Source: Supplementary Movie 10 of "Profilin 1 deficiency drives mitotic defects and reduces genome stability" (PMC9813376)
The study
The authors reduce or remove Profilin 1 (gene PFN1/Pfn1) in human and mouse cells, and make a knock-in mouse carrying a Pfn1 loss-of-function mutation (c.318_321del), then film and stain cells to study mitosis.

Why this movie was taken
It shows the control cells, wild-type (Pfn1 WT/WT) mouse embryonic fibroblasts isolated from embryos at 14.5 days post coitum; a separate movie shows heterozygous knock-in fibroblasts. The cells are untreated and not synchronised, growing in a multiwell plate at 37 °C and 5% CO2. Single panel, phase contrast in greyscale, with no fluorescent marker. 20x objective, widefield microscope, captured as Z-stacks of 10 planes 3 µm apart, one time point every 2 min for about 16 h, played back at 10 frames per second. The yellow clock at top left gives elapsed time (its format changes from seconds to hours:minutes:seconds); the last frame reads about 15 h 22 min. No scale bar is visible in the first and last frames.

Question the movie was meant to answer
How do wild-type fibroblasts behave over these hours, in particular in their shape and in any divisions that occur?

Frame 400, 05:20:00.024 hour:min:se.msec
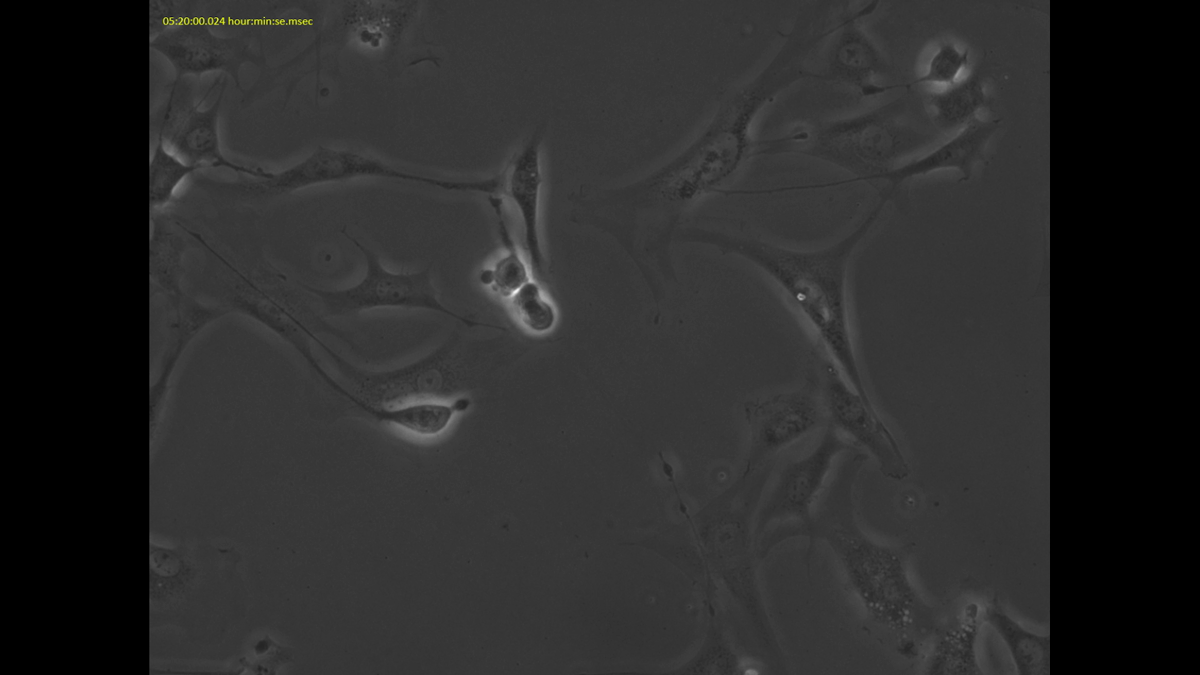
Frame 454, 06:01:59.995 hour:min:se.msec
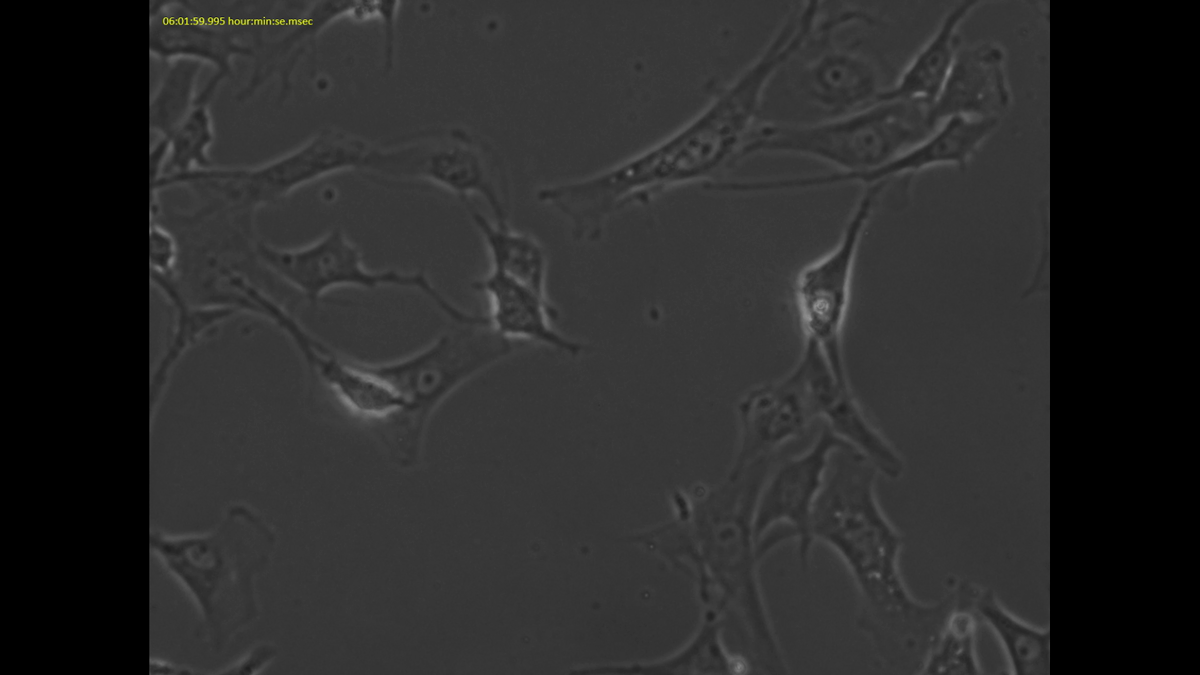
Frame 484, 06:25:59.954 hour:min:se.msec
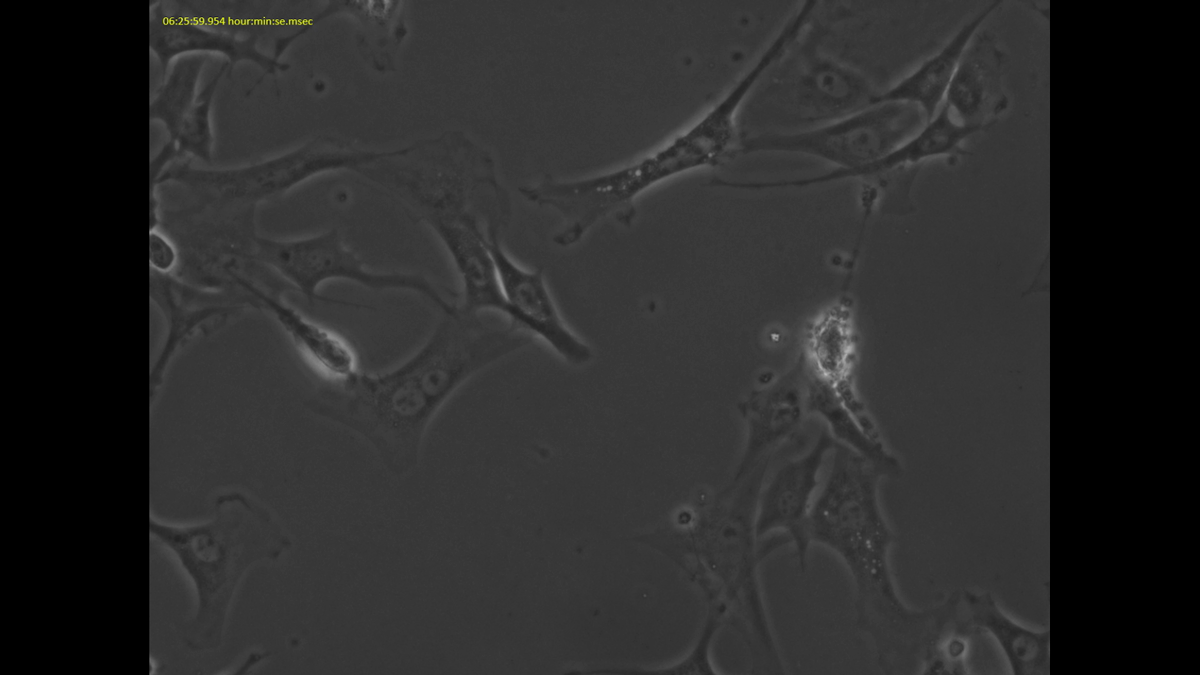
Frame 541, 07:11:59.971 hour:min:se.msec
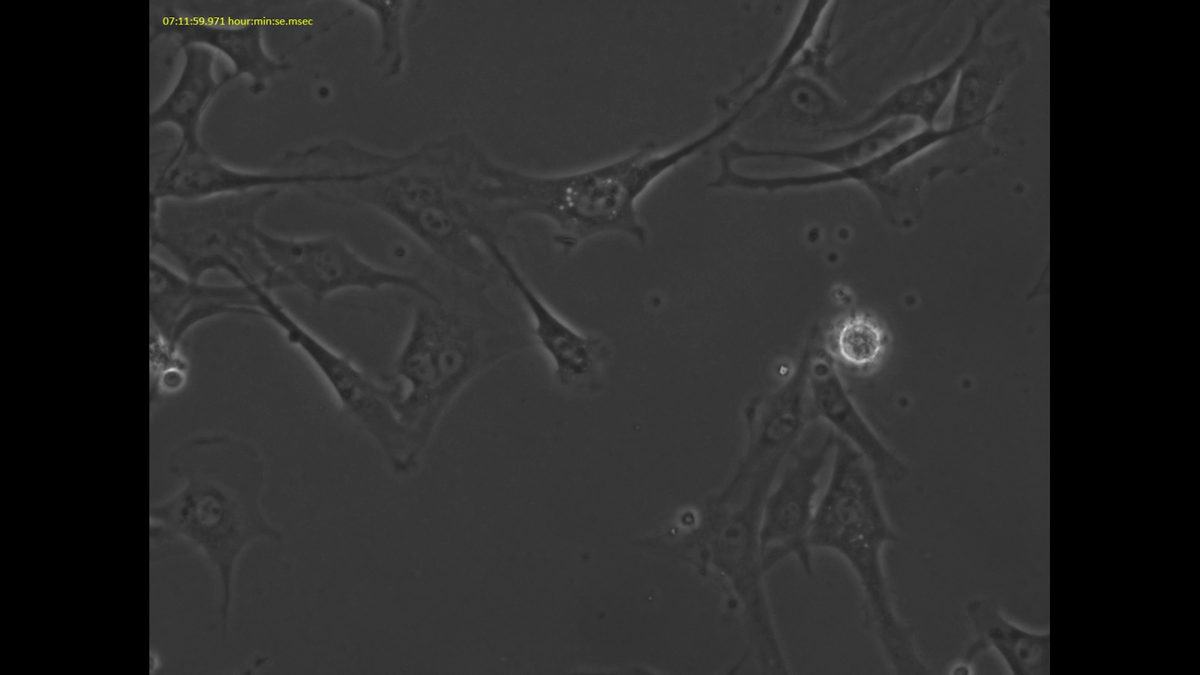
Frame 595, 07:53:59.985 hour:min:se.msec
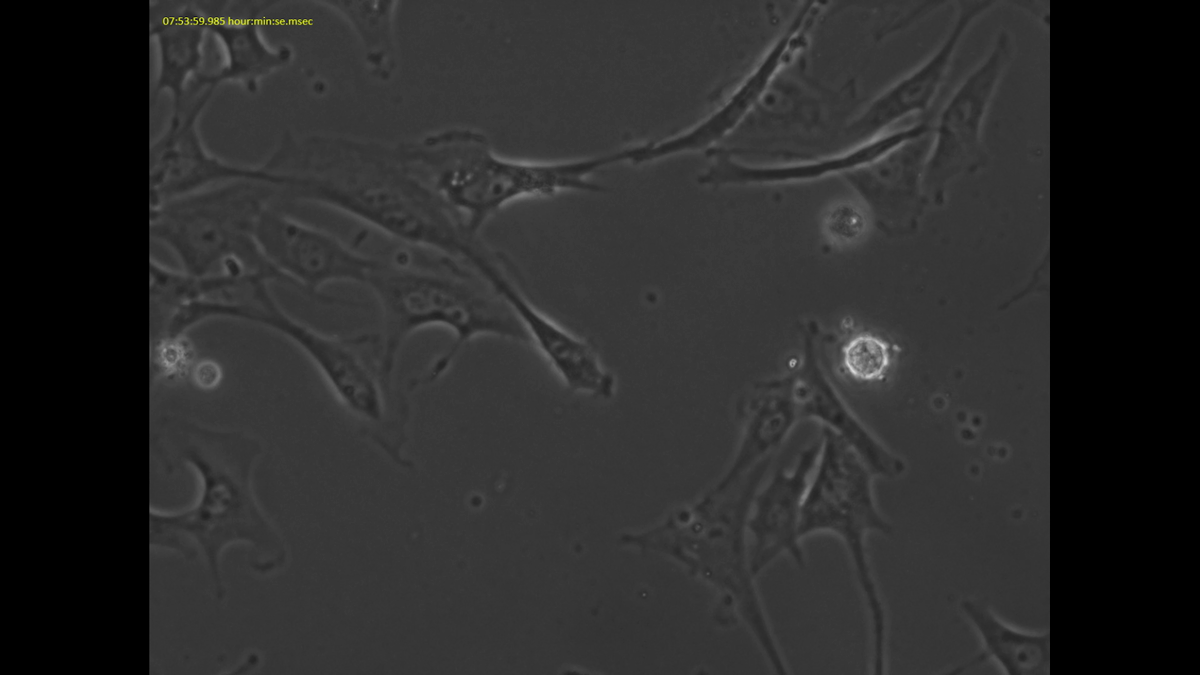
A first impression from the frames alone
A wild-type control cell furrows, ends as one body and later shows two nuclei. Seen: the cell rounds by about 5:36, blebs, is constricted into two lobes at 5:42-5:46, then is a single spindle by 6:00 with no sister. Two nuclei pressed together without a boundary are clearest from about 12:24. Inference: the furrow regressed, or abscission failed and the daughters re-fused. Known: cultured mouse embryonic fibroblasts can become binucleate through failed cytokinesis. It matters here because this is the control for a cytokinesis study, so the baseline failure rate is not zero. Weak point: the nuclei were not followed continuously through mitosis.

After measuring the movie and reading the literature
A normal control cell fails to divide
In the healthy control movie one mouse fibroblast rounds up, starts to pinch in two, relaxes back into a single cell and is later seen with two nuclei, a failed division that wild-type fibroblasts are already known to show in culture.

What could not be tested comes first: there is no DNA or membrane marker and no Z-stack, and the nuclei of this cell are not resolved from about 5:38 to 8:20. The body is followed throughout.

The movie is the wild-type control for a study in which loss of Profilin 1 makes cells fail cytokinesis. The first reader reported that one control cell furrows, ends as one body and later has two nuclei. This holds up for that one cell, 1 of 7 mitoses scorable inside the field.

Before division the cell has a single large nucleus and sits beside a neighbour that already has two. It rounds from about 5:12 and is a smooth oval by 5:36, with two dark clumps that I read as separated chromosomes. It blebs and forms two lobes. At 5:52-5:54 a bright cleft opens from the upper side, while a dark bridge continues along the lower side. By 5:58 the cleft has closed (brightest point 161, then 63). This measure is imperfect: it also dips to 84-94 before the deepest furrow, and one successful control falls to 88. A silhouette measure failed outright.

One body remains. By 11:17-11:30 two nuclei of similar size, each with nucleoli, lie together in one dark outline, and they remain so. The neighbour still has exactly its original two nuclei when the spindle moves off it, so no sister is seen there. The left-hand cell carries its nucleus away. Six other mitoses gave two bodies; one of those pairs stays in contact, and mitoses cut by the frame edge were left out.

The best explanation is regression of an incomplete furrow, about 0.85. Re-fusion, a hidden sister and fusion with the left-hand cell remain possible. Ploidy and cause are untested.

The same sequence appears in the paper's knock-out RPE1 cell (Supplementary Fig. 3) and in one marked heterozygous fibroblast; a second marked cell returns to one body without visible lobing in the frames sampled. The passages I found do not mention this wild-type cell or give fibroblast counts, but Fig. 6c plots about 17% binucleate wild-type calvarial cells. A 2026 study reports that wild-type embryonic fibroblasts become binucleate spontaneously, mostly by cytokinesis failure. The event is therefore real but ordinary. Its value is a caution: one control movie contains one failure, so comparing fibroblast genotypes needs counts, which I did not make in Movie 11.

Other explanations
1. Abscission failure or re-fusion after full ingression: about 0.07. For: two lobes with a bright cleft. Against: the lower dark bridge stays visible and the lobes merge within about 5 min; a single plane cannot fully exclude it.
2. Completed division with the sister hidden over or under the neighbour: about 0.03. For: the right lobe shrinks against the neighbour at 443-451. Against: the neighbour shows only its two original nuclei, and no sister emerges at 479-531.
3. Fusion with, or overlap by, the left-hand cell: about 0.04. For: processes touch and run along the same strand, and the nuclei are unresolved for 2.7 h. Against: that cell's nucleus moved away, and both later nuclei sit inside one dark outline.
4. One lobed nucleus: about 0.01. Against: two rims with separate nucleoli at 937-1047.

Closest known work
PMC13147676 (opened), nearest: primary wild-type mouse embryonic fibroblasts spontaneously double their genome; binucleate cells near 30% by passage 5; over 80% of observed doubling events are cytokinesis failures by live imaging. Same: cell type, mechanism class and outcome. Different: FUCCI reporter at 20 min intervals, E13.5 embryos and many cells; here one unlabelled cell at 2 min intervals. What is left as new: only that the published control movie of this Profilin 1 study contains such an event.
PMC9813376 (source, opened): Fig. 6c shows binucleate wild-type calvarial cells; Supplementary Fig. 3a shows the same sequence in a knock-out RPE1 cell.
PMC4505553 and PMC3343085 (abstracts only): cytokinesis failure with a mutant cause or telomere dysfunction.

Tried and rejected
Silhouette neck ratio failed on positive controls. First control crops were misplaced and redone. My first count, 1 of 8, included a mitosis cut by the left edge (frames 211-291); on re-inspection its outcome cannot be scored, so the count is now 1 of 7. The pair at lower right (329-471) gives two bodies that stay in contact until they leave the crop, counted as divided but with less certainty. Also not scored: left edge 837-891, top edge 1051-1133, and a rounding cell at 851-951 that shrinks, probably dying. Daughters were not all followed to the end, so a later re-fusion among the six was not excluded.

